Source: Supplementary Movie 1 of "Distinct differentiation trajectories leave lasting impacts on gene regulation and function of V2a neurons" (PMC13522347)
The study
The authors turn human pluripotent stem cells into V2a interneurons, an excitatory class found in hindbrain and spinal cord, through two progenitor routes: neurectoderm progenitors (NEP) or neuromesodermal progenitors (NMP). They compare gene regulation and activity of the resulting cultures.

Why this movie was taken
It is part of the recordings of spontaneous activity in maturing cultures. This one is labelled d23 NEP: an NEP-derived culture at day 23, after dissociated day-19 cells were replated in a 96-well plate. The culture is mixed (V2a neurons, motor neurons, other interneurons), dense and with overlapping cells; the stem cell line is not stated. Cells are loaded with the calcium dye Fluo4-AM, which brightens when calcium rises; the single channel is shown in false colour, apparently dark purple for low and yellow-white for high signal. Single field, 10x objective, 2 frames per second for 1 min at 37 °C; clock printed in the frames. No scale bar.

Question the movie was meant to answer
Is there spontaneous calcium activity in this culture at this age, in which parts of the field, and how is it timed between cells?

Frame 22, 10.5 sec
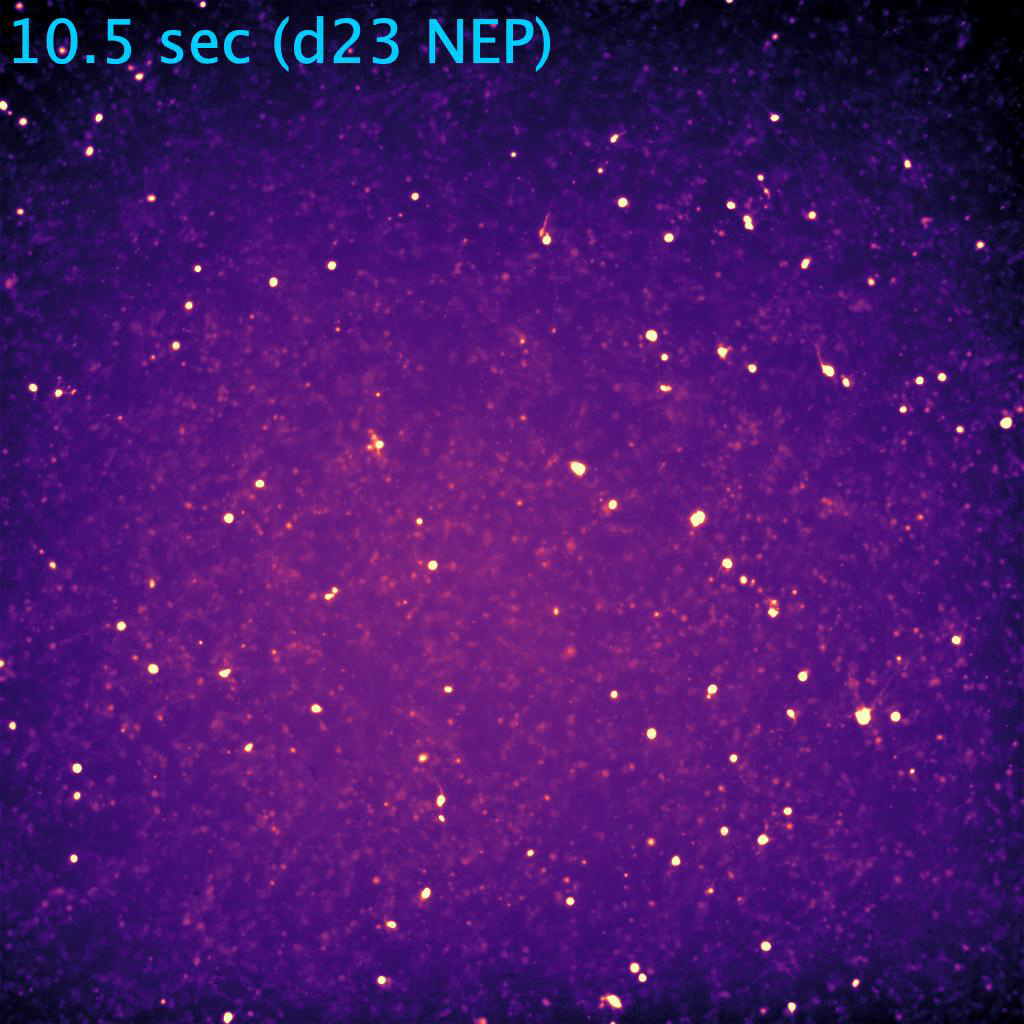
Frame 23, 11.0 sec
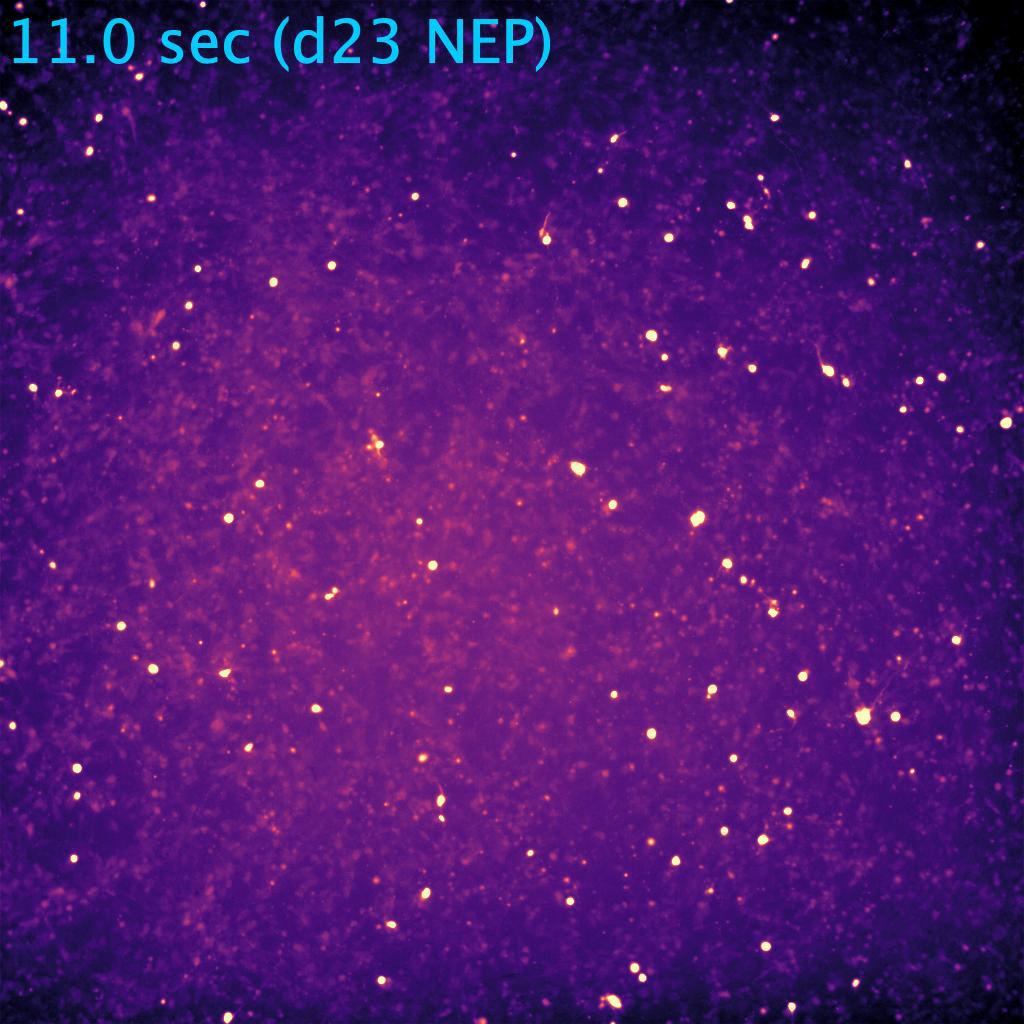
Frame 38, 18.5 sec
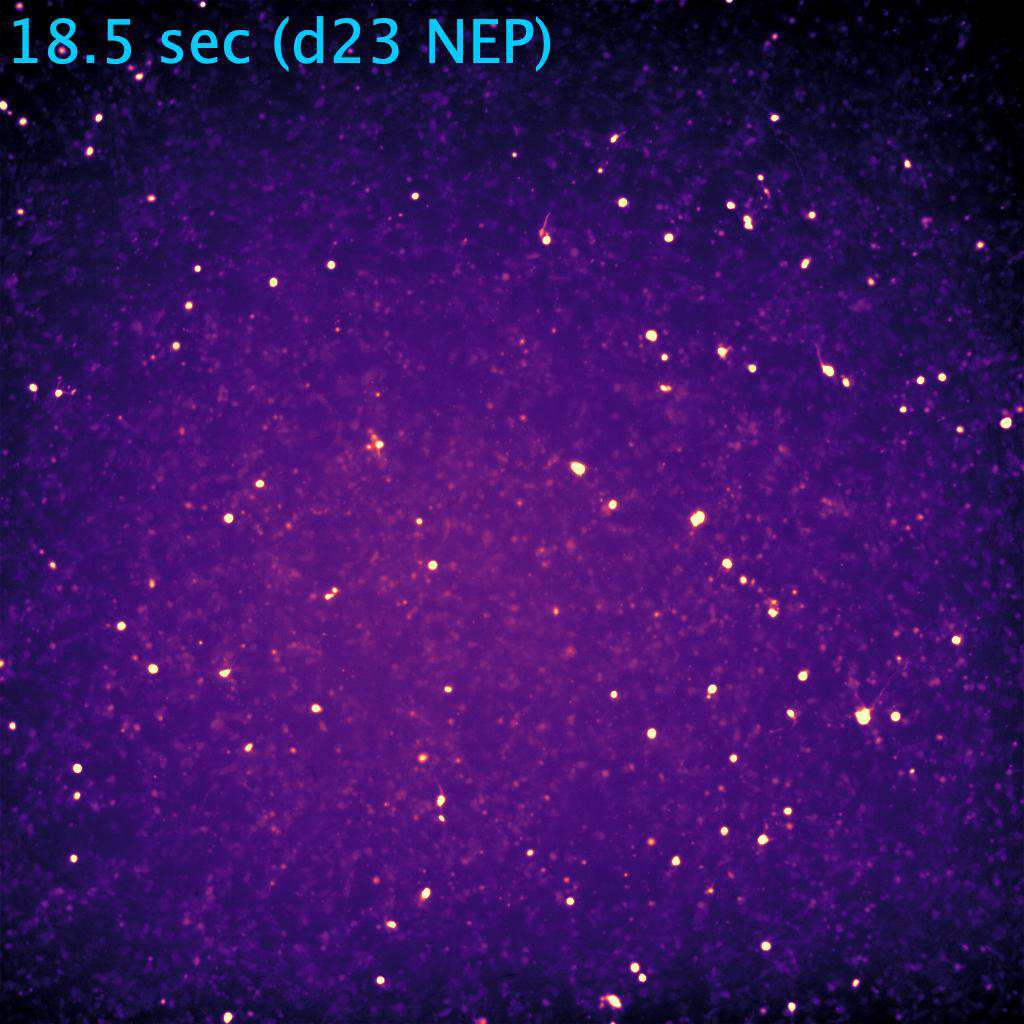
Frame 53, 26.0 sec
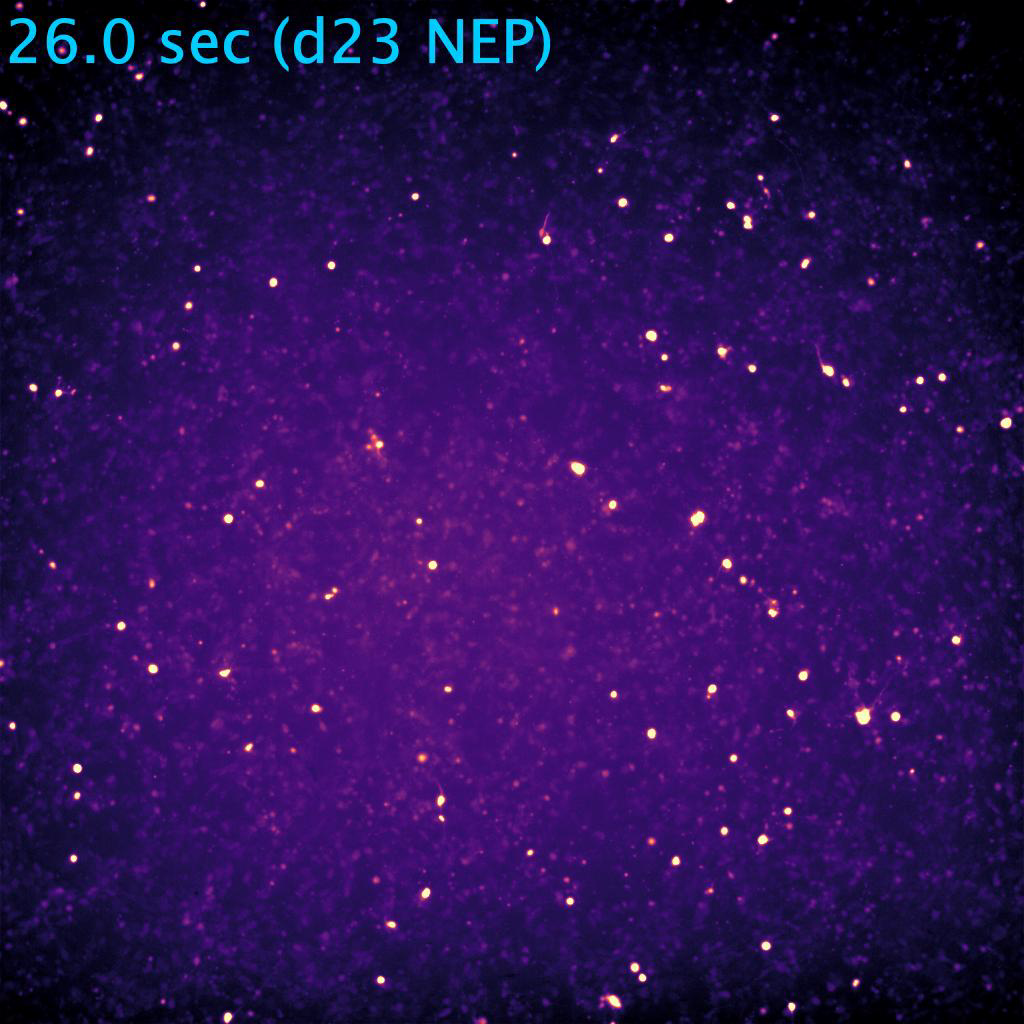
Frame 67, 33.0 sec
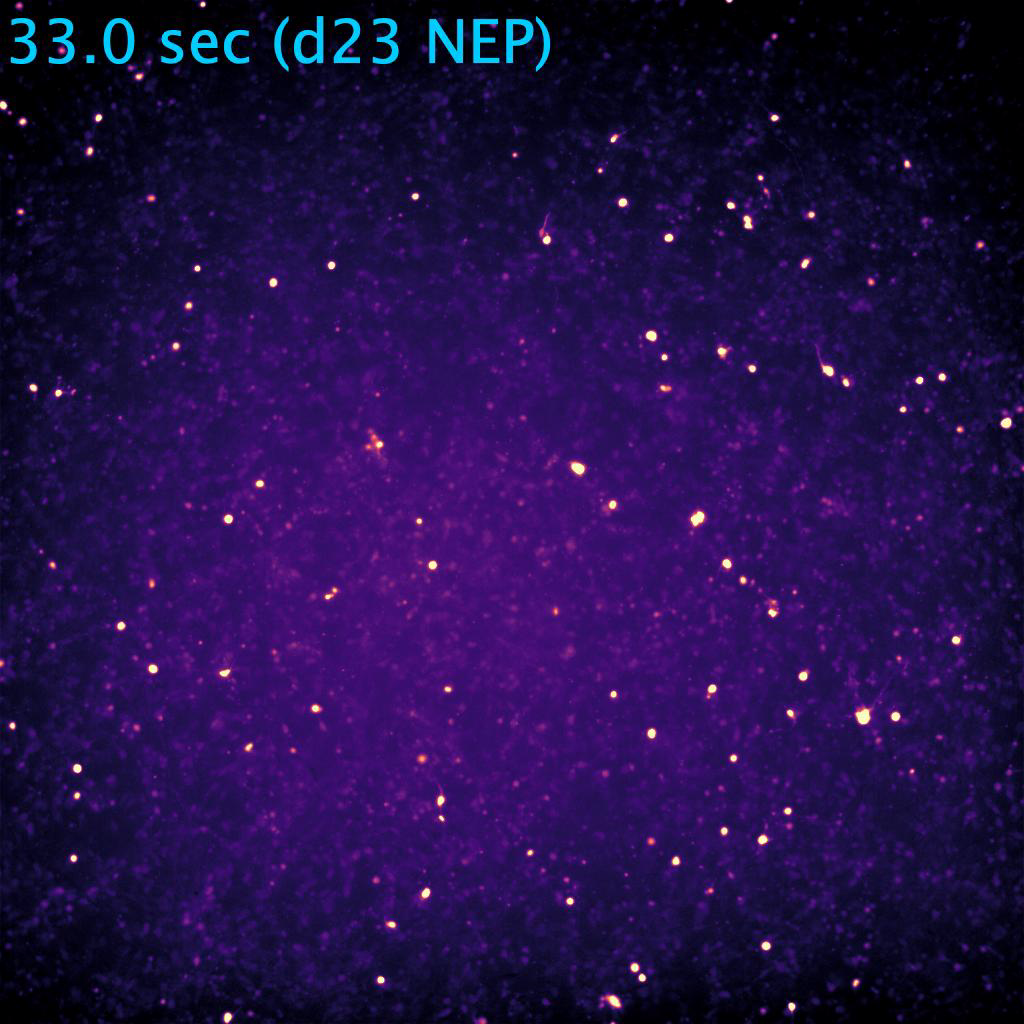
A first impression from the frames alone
Two network bursts start in different regions and recruit the culture in nearly opposite order. Seen: the first burst is strongest at one corner at 11.0 s and reaches the far side by 11.5 s. The second starts faintly on the side away from that corner at 33.0 s, and the corner that led before is among the last areas to peak at 34.0 s. Known: cultured cortical networks use several burst initiation zones (PMC6554329). Inference: a mixed human hindbrain/spinal-type culture only four days after replating already has at least two sites able to ignite the whole network, rather than one fixed pacemaker group. The area that led the first burst could be left less excitable and lead less readily next time, or the start site could be chance. Either burst could also have entered from outside the field.

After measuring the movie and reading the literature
Two network bursts enter from different sides
In one dish of young human hindbrain-like neurons, two spontaneous waves of calcium activity swept the imaged area from two different sides about 22 seconds apart, at roughly right angles rather than in reverse order, which resembles what rodent nerve-cell cultures are known to do.

The movie shows a dense carpet of young human hindbrain-type neurons whose calcium signal fades smoothly for a minute, interrupted by two bursts that involve the whole field. The first reader proposed that they start in different regions and recruit the culture in nearly opposite order. What cannot be tested here comes first: the rest of the well was not imaged, there are only two bursts, and no blockers were used, so start sites, the cause of the switch and mechanism stay open.

The difference holds in both bursts of this one culture. At 11.0 s the rise is about 10 units in the upper left and below 1 at the right edge. At 33.0 s the first faint rise is along the bottom, and the top, including the earlier leader, peaks only at 34.0 s. Fitted onsets give one front running right and slightly down and one running upward.

The reversal fails. The fronts differ by 100 degrees (95-106) and block orders are uncorrelated, -0.07. This is not noise: half the pixels predict the other half's order at 0.97-0.99 within a burst. Of 928 blocks, 473 swap early and late halves and 455 do not. In 1,323 of 1,352 soma-sized spots the correlation is +0.06, and with local background removed +0.16 in 1,159, weakly the same order rather than the opposite.

Camera readout, flicker or focus cannot make two fronts in different directions. But both fronts enter across an edge, with sources fitted outside the picture. 'Two sites able to ignite the network' is thus an inference. It is likelier than one source with straight spread, but curved or re-entrant routes remain possible.

The older NMP culture, a different lineage and age, switches too: three of five bursts led from the right, two from the left, with reproducible order. The right led two in a row, so the last leader is not always avoided. The d23 NMP movie is inconclusive, and d43 NEP has no such bursts.

The source paper says bursts are simultaneous or rapidly propagating waves and counts them; I found nothing on direction or origin, though the Fig. 4 image could not be opened. The nearest paper, PMC6554329, already shows alternating initiation zones in cortical cultures; spinal slices have about five burst sources, and waves in one mouse embryo's cord can start at different ends. What remains new is a small human V2a-type example of ordinary network behaviour.

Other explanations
1. One external source reaching the field by curved routes, or a re-entrant wave. FOR: both sources fit outside the frame; re-entry is documented in cortical cultures under GABA-A block. AGAINST: direction changes 100 deg in 22.5 s with nothing crossing in between. Not excluded, about 22%.
2. After-burst fatigue of the last leader causes the switch (compatible with two zones). FOR: upper left leads, then is late. AGAINST: order is uncorrelated, not reversed; burst 1's leaders fall near mid-rank (60th percentile) in burst 2; in d43 NMP the right led two in a row. Untestable with two bursts; about 10%.
3. Rolling-shutter or row timing. FOR: burst 2 runs roughly along image rows. AGAINST: the same readout applies to burst 1, which runs mainly across columns; the burst 2 front is tilted. About 1%.
4. Flicker, focus, splice or display scaling. AGAINST: front-like spread with a calcium-like tail and smooth baseline; placebo windows show no direction. The field-wide drops in d43 NEP look different. About 1%.
5. Glial calcium wave. AGAINST: the field is crossed in about 0.4-0.5 s, of the order of mm/s at any plausible 10x pixel size, against tens of micrometres per second for classic glial waves (established knowledge). About 1%.

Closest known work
NEAREST: PMC6554329 (opened): rat cortical cultures on arrays covering the whole network; alternating burst initiation zones trigger specific propagation patterns, often near the boundary, with transient depression proposed. Same phenomenon, far better sampled. Left as new: only the cell system (human stem-cell-derived, V2a-containing, day 23), with two bursts.
PMC7198714 (opened by keyword): embryonic rodent spinal slice cultures have 4.9 +/- 2.4 burst sources per culture. Same kind in spinal tissue; slices, electrodes.
PMC3625830 (review, opened by keyword): in one E12 mouse brainstem-spinal cord, one wave starts in the upper cervical and another in the lumbosacral cord. Closest developmental parallel; intact tissue.
PMC5118796 (opened by keyword): global events in cortical cultures could start in any of four regions; re-entry under GABA-A block.
PMC6811747 (opened by keyword): Chx10+ hindbrain V2a cultures burst synchronously across the culture; no origin-switching passage returned.
PMC13433133 (not opened; abstract): initiation zones reorganize after stimulation.

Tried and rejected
Nearly opposite order: rejected in blocks (100 deg; -0.07; 473 of 928 swap) and soma-sized spots (+0.06; +0.16 with background removed). Start site within the field: not supported. Pre-burst focus: nothing convincing at frame 22, diffuse upward streaks at frame 67, possibly fibre bundles. Placebo windows: smooth baseline-curvature drift up to 2.7 and 0.56 units over 11 frames, largest single step 0.24, no direction. Leader avoidance: untestable here, and in d43 NMP the right led two in a row. d43 NMP plane fits are weak (R2 0.12-0.50), so I rely on rank correlations, left-right lags and split-half checks. d23 NMP order: inconsistent and untested for reliability. Not possible: fits on raw data, as the movie is colour-mapped and cells overlap.

